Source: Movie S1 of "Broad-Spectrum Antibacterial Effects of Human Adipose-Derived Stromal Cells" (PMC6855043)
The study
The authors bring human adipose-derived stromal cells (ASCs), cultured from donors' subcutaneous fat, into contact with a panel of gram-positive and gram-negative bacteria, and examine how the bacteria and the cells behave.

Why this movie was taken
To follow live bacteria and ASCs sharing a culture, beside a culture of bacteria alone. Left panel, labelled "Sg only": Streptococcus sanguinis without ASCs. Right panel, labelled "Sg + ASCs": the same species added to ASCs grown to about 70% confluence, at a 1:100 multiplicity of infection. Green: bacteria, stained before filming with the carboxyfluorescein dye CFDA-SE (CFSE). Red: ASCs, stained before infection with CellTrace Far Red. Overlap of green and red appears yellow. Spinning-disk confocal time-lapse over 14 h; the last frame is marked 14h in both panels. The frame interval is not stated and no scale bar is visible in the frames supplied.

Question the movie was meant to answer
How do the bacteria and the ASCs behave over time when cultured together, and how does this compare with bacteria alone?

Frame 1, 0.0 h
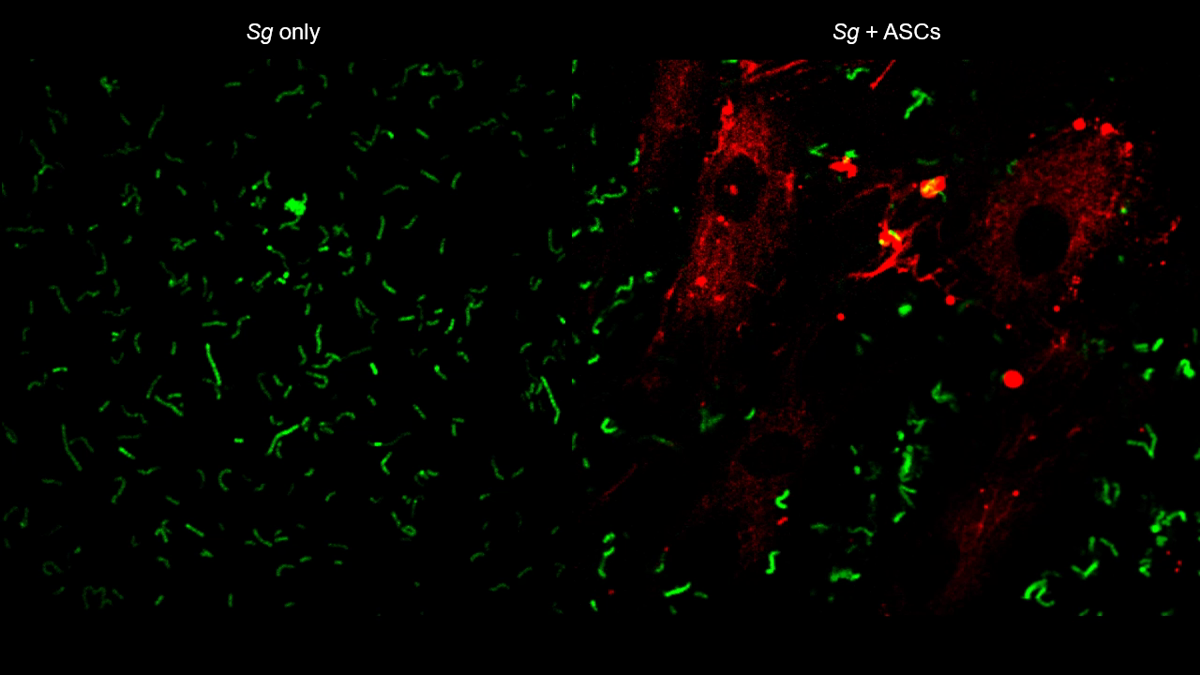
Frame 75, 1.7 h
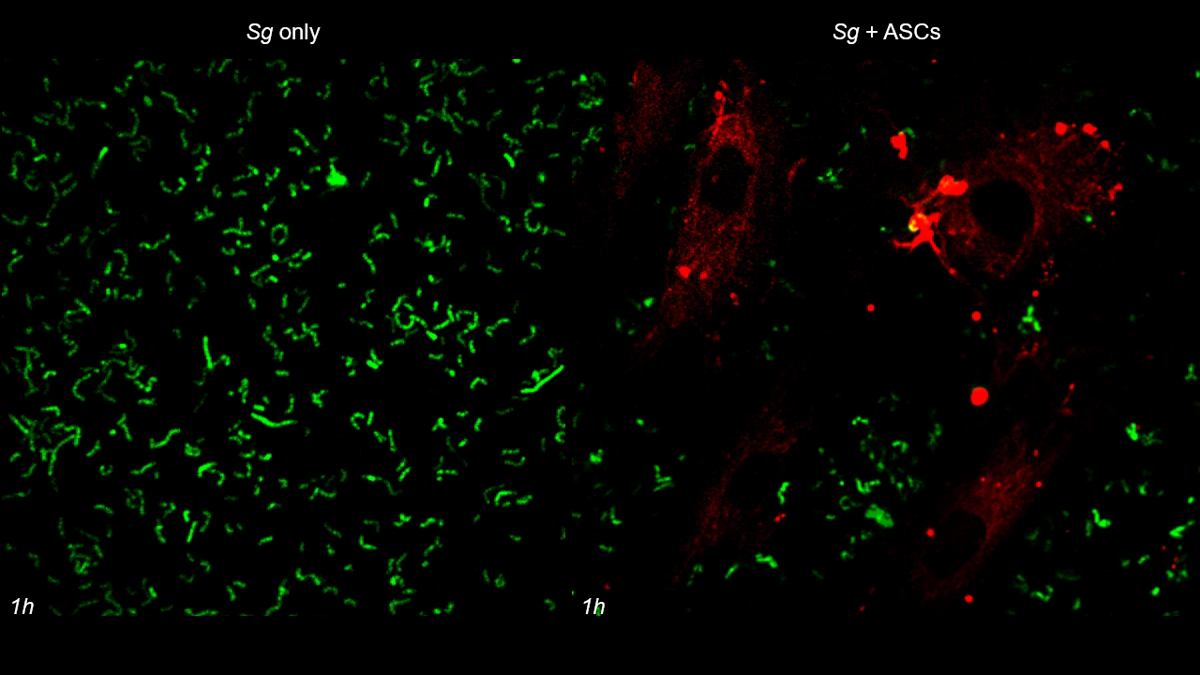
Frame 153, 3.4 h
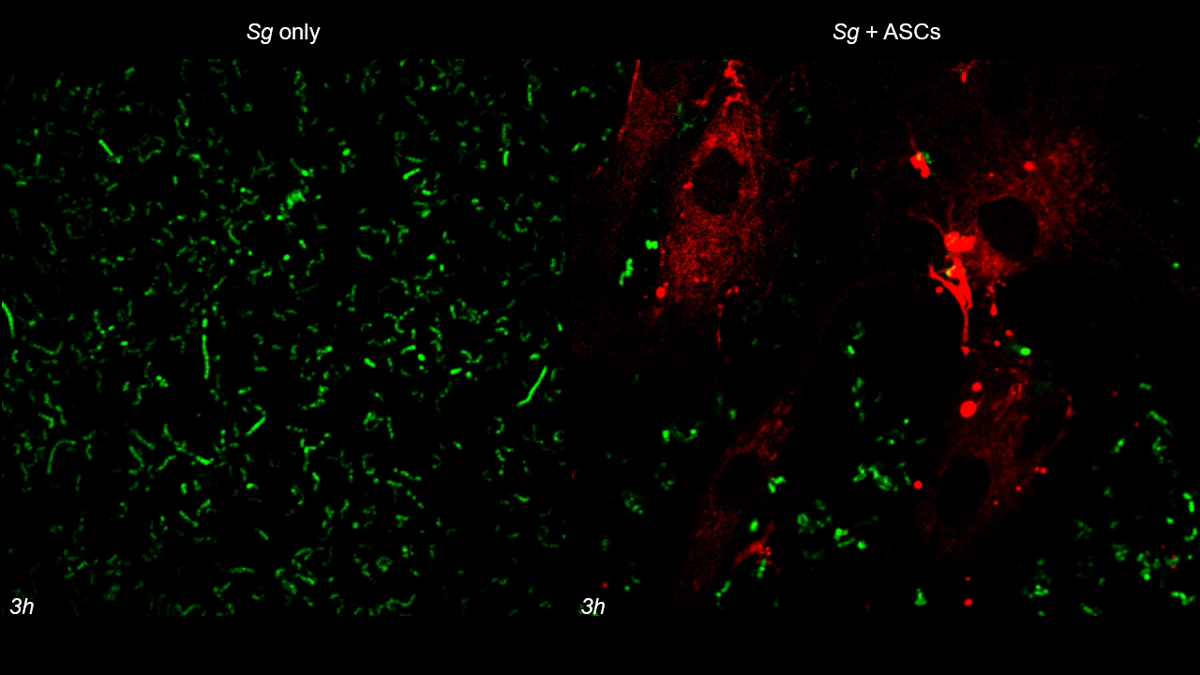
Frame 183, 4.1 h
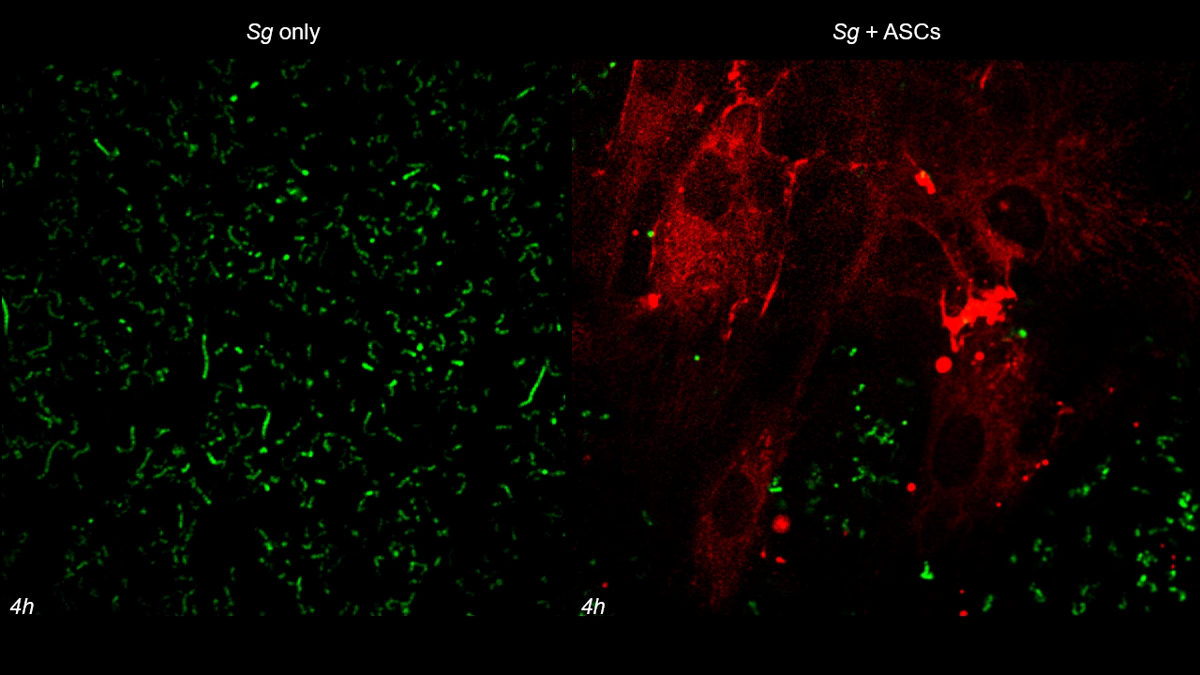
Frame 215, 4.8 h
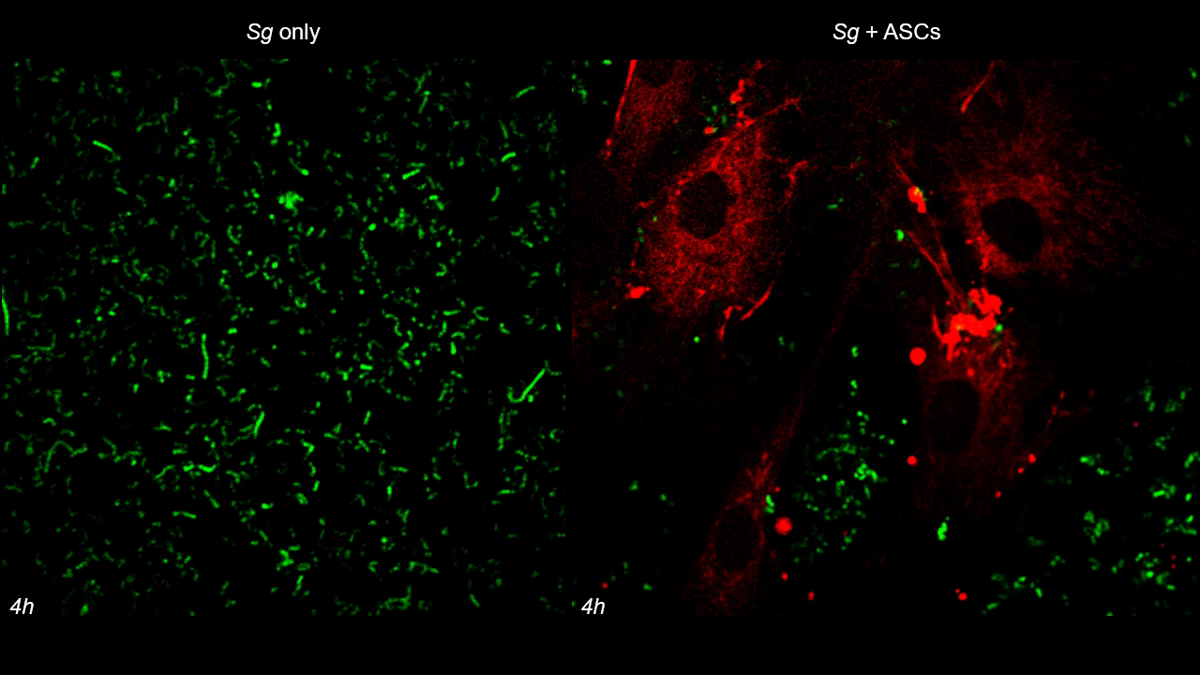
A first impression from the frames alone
Bacterial signal is lost one body at a time, while bacteria at the edge of a nearby body survive the same focus dip. Frames: bacteria overlap two bright bodies at the start. The rounded body loses its CFSE signal by about 2 h. On the branched structure, the signal goes from a line to a curled C-shape to a dot, then to a trace near 4 h. Bacteria at the edge of the small upper body also dim near 4.1 h but return by 4.8 h, while the branched structure regains only a trace. Staggered loss without matching recovery is hard to explain by bleaching or focus alone. Established knowledge: carboxyfluorescein is quenched at acid pH. Inference: enclosed chains may be folded into acidifying compartments while edge-attached bacteria stay outside. If so, the dye would undercount internal bacteria, and fading would not by itself show killing.

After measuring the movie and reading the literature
One of two bright bodies loses bacterial glow
Of two bright cell-derived bodies overlaid by green-stained bacteria, one loses about five-sixths of its green signal, more than any comparison bacteria followed, while the other fades no more than bacteria at a nearby edge until the focal plane shifts; whether acid, digestion or tilting out of focus is the cause cannot be told.

What cannot be tested comes first: the movie has one optical plane, no pH-insensitive bacterial label and no acidification block. Enclosure, acidity and killing are not seen.

What is seen is a real loss of green over one of two bright bodies. The rounded body falls from 26,648 to 1,262 display units between frames 1 and 81, then returns to about a quarter of its start, a result stable to box placement until frame 93. Late over early, it keeps 0.16 of its signal. Six comparisons, the outside-edge group and five other resident spots, keep 0.36 to 1.75. This went against my first reading that bleaching and focus would cover it. Nor was the frame 81 dip field-wide, and the red outline and the neighbouring C stay crisp.

Other parts of the original observation fail. The edge bacteria do not simply survive: they lose about half, and to frame 57 the rounded body fades in step with them. The branched body, at 0.57, loses no more than the edge group before frame 153. Its 'line to C to dot' is two separate objects, and the C forms with a net gain in green. Its disappearance near 4 h coincides with a threefold rise of red haze and near-loss of the edge bacteria, which later return. Compact spots reappear in the merged red mass too, at least one an edge bacterium moved in.

The cause on the rounded body is open. Tilt and local focus (40%) are favoured by fluctuations shared with the branched body, which survive removal of the frame 75-87 dip (r = 0.74, p = 0.0002), by partial recovery and by the body moving and merging. The branch-edge correlation does not survive that removal (p = 0.07). Acid quenching and digestion get 25% each: loss exceeds every control and a band becomes faint puncta, but half the loss is gradual and shared. Bleaching or dilution alone gets 10%.

In the sister movie, one captured bacterium over a bright body stays saturated with no downward trend (0 of 1 repeats); clipping could hide moderate loss.

The nearest paper I opened follows FITC beads on epithelial cells and fibroblasts, which dim abruptly on acidification (PMC2699028). The source reports LAMP-1 co-localisation and pHrodo uptake but describes no fading of individual bodies. What remains is one uncontrolled example of a possibly known phenomenon, and a sensible caution about CFSE.

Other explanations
(1) Acid quenching of carboxyfluorescein, about 25% for the rounded body. For: it loses more than all six comparisons; steep extra fall at fr 69-81 (about two intervals) with incomplete return; FITC beads show this in non-professional phagocytes (PMC2699028); source reports pHrodo and LAMP-1 for Sg. Against: half the loss is gradual and in step with outside-edge bacteria; partial return; the C over the other body stays near clipping for 3+ h; S2 bacterium stays bright (1 of 1); enclosure not shown.
(2) Digestion, lysis or dye release, about 25%. For: compact band becomes faint scattered puncta; slow course. Against: puncta lie near the display floor; same missing enclosure test; partial return.
(3) Bleaching or CFSE dilution alone, about 10% (lowered after). For: edge group falls to 0.59 and some residents fall. Against: other residents at 0.79, 1.02 and 1.75. Local growth can offset dilution in summed signal, so this control is not pure.
(4) Red saturation hiding green: green was measured as its own channel; only faint edge ringing.
(5) Folding of chains into compartments: contradicted by the two-object start and net gain.

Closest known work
Nearest, opened in passages: PMC2699028: single FITC beads on MDCK, Caco-2 and NIH 3T3 cells drop abruptly in green on acidification, in minutes. Same: particle-by-particle loss of a fluorescein label in non-professional phagocytes. Different: beads not live bacteria, abrupt, uptake measured. Left as new: at most one uncontrolled example with CFSE S. sanguinis and ASC-derived material.
PMC1621068 (opened in passages): CFSE Borrelia in neutrophils becomes 'spotted', intact bacteria not detected; attachment and uptake not separable by cytometry.
PMC8742185 (opened in passages): human adipose MSC phagocytosis by cytometry/TEM, no live dye kinetics.
Not opened, abstract only: PMC7775508 (BCECF-labelled S. aureus, neutrophil phagosome pH), PMC5964189 (yeast tracking in macrophages).

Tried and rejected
My first reading, that shared bleaching plus focus explained both bodies, was weakened by the resident-bacteria test in a check and is withdrawn for the rounded body. Automatic red-mask tracking failed after about fr 93 when masks merged; hand-anchored boxes used and checked for robustness. Free-bacteria peak brightness is flat but clipped and replenished. Left-panel rods/clump are saturated or unreliably tracked; not used. Haze change correlates only moderately with green change (0.43-0.48), so focus is supported but not sufficient. Later frames viewed gave no clean enclosed/edge pair.

